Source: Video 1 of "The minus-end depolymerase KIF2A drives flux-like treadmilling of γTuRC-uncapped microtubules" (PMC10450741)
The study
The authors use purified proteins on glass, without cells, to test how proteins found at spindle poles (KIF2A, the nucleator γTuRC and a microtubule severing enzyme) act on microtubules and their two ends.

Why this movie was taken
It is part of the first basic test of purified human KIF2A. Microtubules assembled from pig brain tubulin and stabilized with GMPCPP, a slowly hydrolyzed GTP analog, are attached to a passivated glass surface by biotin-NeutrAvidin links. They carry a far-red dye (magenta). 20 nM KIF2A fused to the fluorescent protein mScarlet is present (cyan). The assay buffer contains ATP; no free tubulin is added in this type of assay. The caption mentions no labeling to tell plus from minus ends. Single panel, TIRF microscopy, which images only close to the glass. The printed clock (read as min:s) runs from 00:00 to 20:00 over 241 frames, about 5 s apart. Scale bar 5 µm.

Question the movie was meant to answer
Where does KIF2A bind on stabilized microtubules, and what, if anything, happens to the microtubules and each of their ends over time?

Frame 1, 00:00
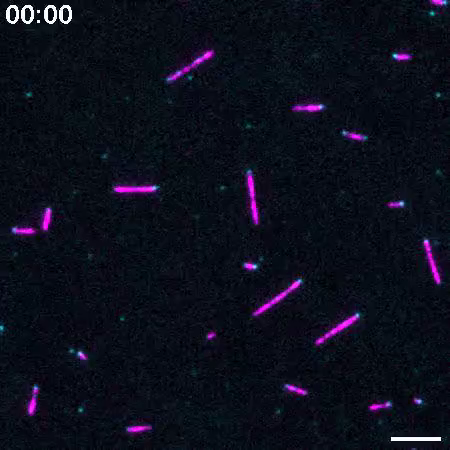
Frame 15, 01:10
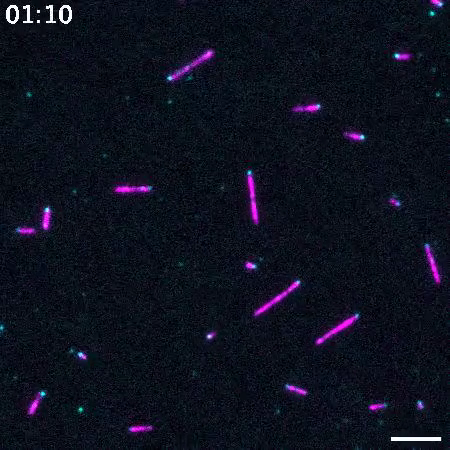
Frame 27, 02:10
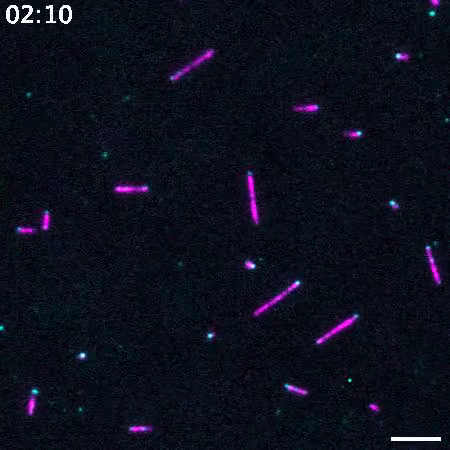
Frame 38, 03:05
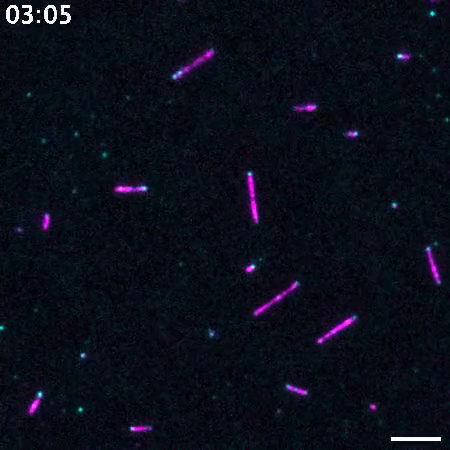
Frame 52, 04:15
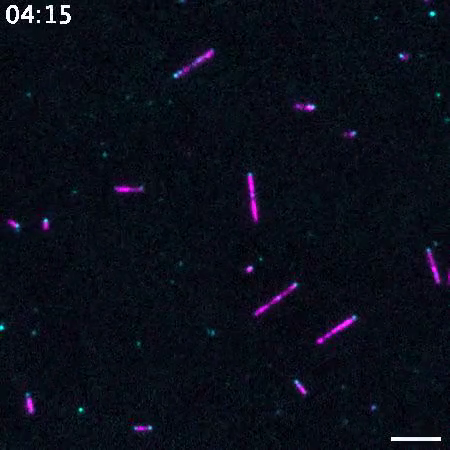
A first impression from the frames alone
KIF2A shortens stabilized microtubules almost only from one end, the end it occupies. Seen: each long filament carries KIF2A mainly at one tip from the start. That tip retreats by micrometres while the opposite tip stays within about 0.5 µm. Established: GMPCPP microtubules are chemically alike along their length, and the better-known kinesin-13 MCAK removes tubulin from both ends of such lattices. One-sided removal without any partner protein is therefore unexpected for the family. Inference: KIF2A itself reads which tubulin face is exposed, probably the minus end, but this movie has no polarity mark.

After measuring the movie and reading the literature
KIF2A eats microtubules mainly from one end
On stabilized microtubules, the protein KIF2A gathers at one tip and, in 12 of 14 filaments measured, that tip shrank at least twice as fast as the other; this is real, and it is the source paper's own headline result, with that tip identified there as the minus end.

What cannot be tested in this movie comes first: it has no polarity mark, no KIF2A-free field and no comparison motor. Those tests exist only in the paper's figures.

KIF2A is a kinesin-13, a motor that does not walk but pulls tubulin off microtubule ends. The first reader saw stabilized microtubules shorten almost only at the tip KIF2A occupies. The pixels agree. The field does not drift. Picking each tip only from its KIF2A brightness in the first 30 seconds, the occupied end shrank at 3.94 ± 0.49 nm/s and the other at 0.64 ± 0.18. The occupied end was at least twice as fast in 12 of 14 filaments at all six threshold settings. The size of the ratio depends on threshold, because the slow end reads 0.1-0.7 nm/s; the direction does not.

Several measurements go against a strict reading. One filament (diag2) stalled and later faded from its other end. Another (h2) gave equal rates, probably through dim labelling. The near-vertical filament was about even for its first five minutes at some thresholds. Bright tips also pause. Within filaments, minute-to-minute KIF2A brightness did not track speed, but a planted proportional effect would have been caught only 71% of the time, so this null is modest.

In Video 2 the pattern repeats in 3 of 3 seeds measured at 20 nM, while at 2 nM, with tubulin present, seed ends barely move. Video 3 agrees by eye only.

The reader inferred that KIF2A itself reads the exposed tubulin face, probably at the minus end. The paper supplies the evidence. It cites Video 1 for 'strongly asymmetric depolymerization' with KIF2A at the faster end. Polarity-marked seeds show that end is minus; MCAK is symmetric in the same assay. Untagged KIF2A behaves alike. Capping the minus end with iE5 blocks accumulation and shrinkage, plus-end capping does not, and in ADP KIF2A still chooses the minus end. GMPCPP microtubules without spastin or KIF2A look unchanged over five minutes in Fig. S4A.

The observation is confirmed with small exceptions, and the interpretation is supported by the paper rather than by this movie; the exact face recognised remains the authors' suggestion. It is the paper's title claim, plotted in Fig. 1 and Fig. S2, and the contrast with MCAK is its stated surprise. Beyond the source there is only the weak brightness-versus-speed remark, near the heterogeneity marked in Fig. 3B. It scores low as a discovery.

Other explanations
1. Surface tethering blocks one end (about 2%). For: pauses and the diag2 stall. Against: the KIF2A-bright end is the fast one in 12 of 14 filaments of varied orientation; the paper's polarity marks and symmetric MCAK in the same assay.
2. Drift, bleaching or threshold artefact (about 1%). For: uneven labelling and fading affect h2 and diag2, and change the slow-end rate (0.1-0.7 nm/s). Against: drift at most 0.1 px; the independent green tip follows the retreating magenta edge; direction holds at all thresholds.
3. One-ended loss without KIF2A (about 1%). For: no KIF2A-free panel in this movie. Against: Fig. S4A no-protein row unchanged over 5 min by eye; speed rises with KIF2A dose, Fig. 1E; little loss at 2 nM in V2, though with tubulin present.
4. KIF2A only follows an end that shrinks for another reason (about 1%). Against: iE5 removes both accumulation and shrinkage, and minus-end accumulation occurs in ADP.

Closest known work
Nearest, opened: PMC10450741, the source paper. Same movie and same claim, plus polarity, MCAK, nucleotide and capping tests. Nothing of the main finding is left as new.
PMC5090061 (passages opened): MCAK end recognition on GMPCPP microtubules; same lattice and family, but the passages read do not compare plus and minus ends.
PMC11617872 (passages opened): KIF2A with APC at plus ends; cites Guan et al. 2023 (EMBO J, not opened) for CEP170B recruiting KIF2A to minus ends. Differs by using a partner.
PMC6035175 (search abstract only): KIF2A bound to two bent tubulins.
MCAK acting on both ends is cited by the source paper to Desai 1999, Hunter 2003 and Helenius 2006 (not opened).

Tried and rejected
Drift: excluded. Choosing the fast end after the fact: avoided by choosing from early KIF2A brightness. Threshold dependence: direction survives six settings, ratio does not. Tip brightness as predictor of speed: no within-filament relation, limited power. diag2's late loss from the other end as a reversal of preference: not accepted, since a dim KIF2A-bearing outline remains and an overlapped filament or uneven dimming fits as well. L2 excluded because it swivelled. Plus-side seed ends in V2 not used, because growing extensions shift the threshold.

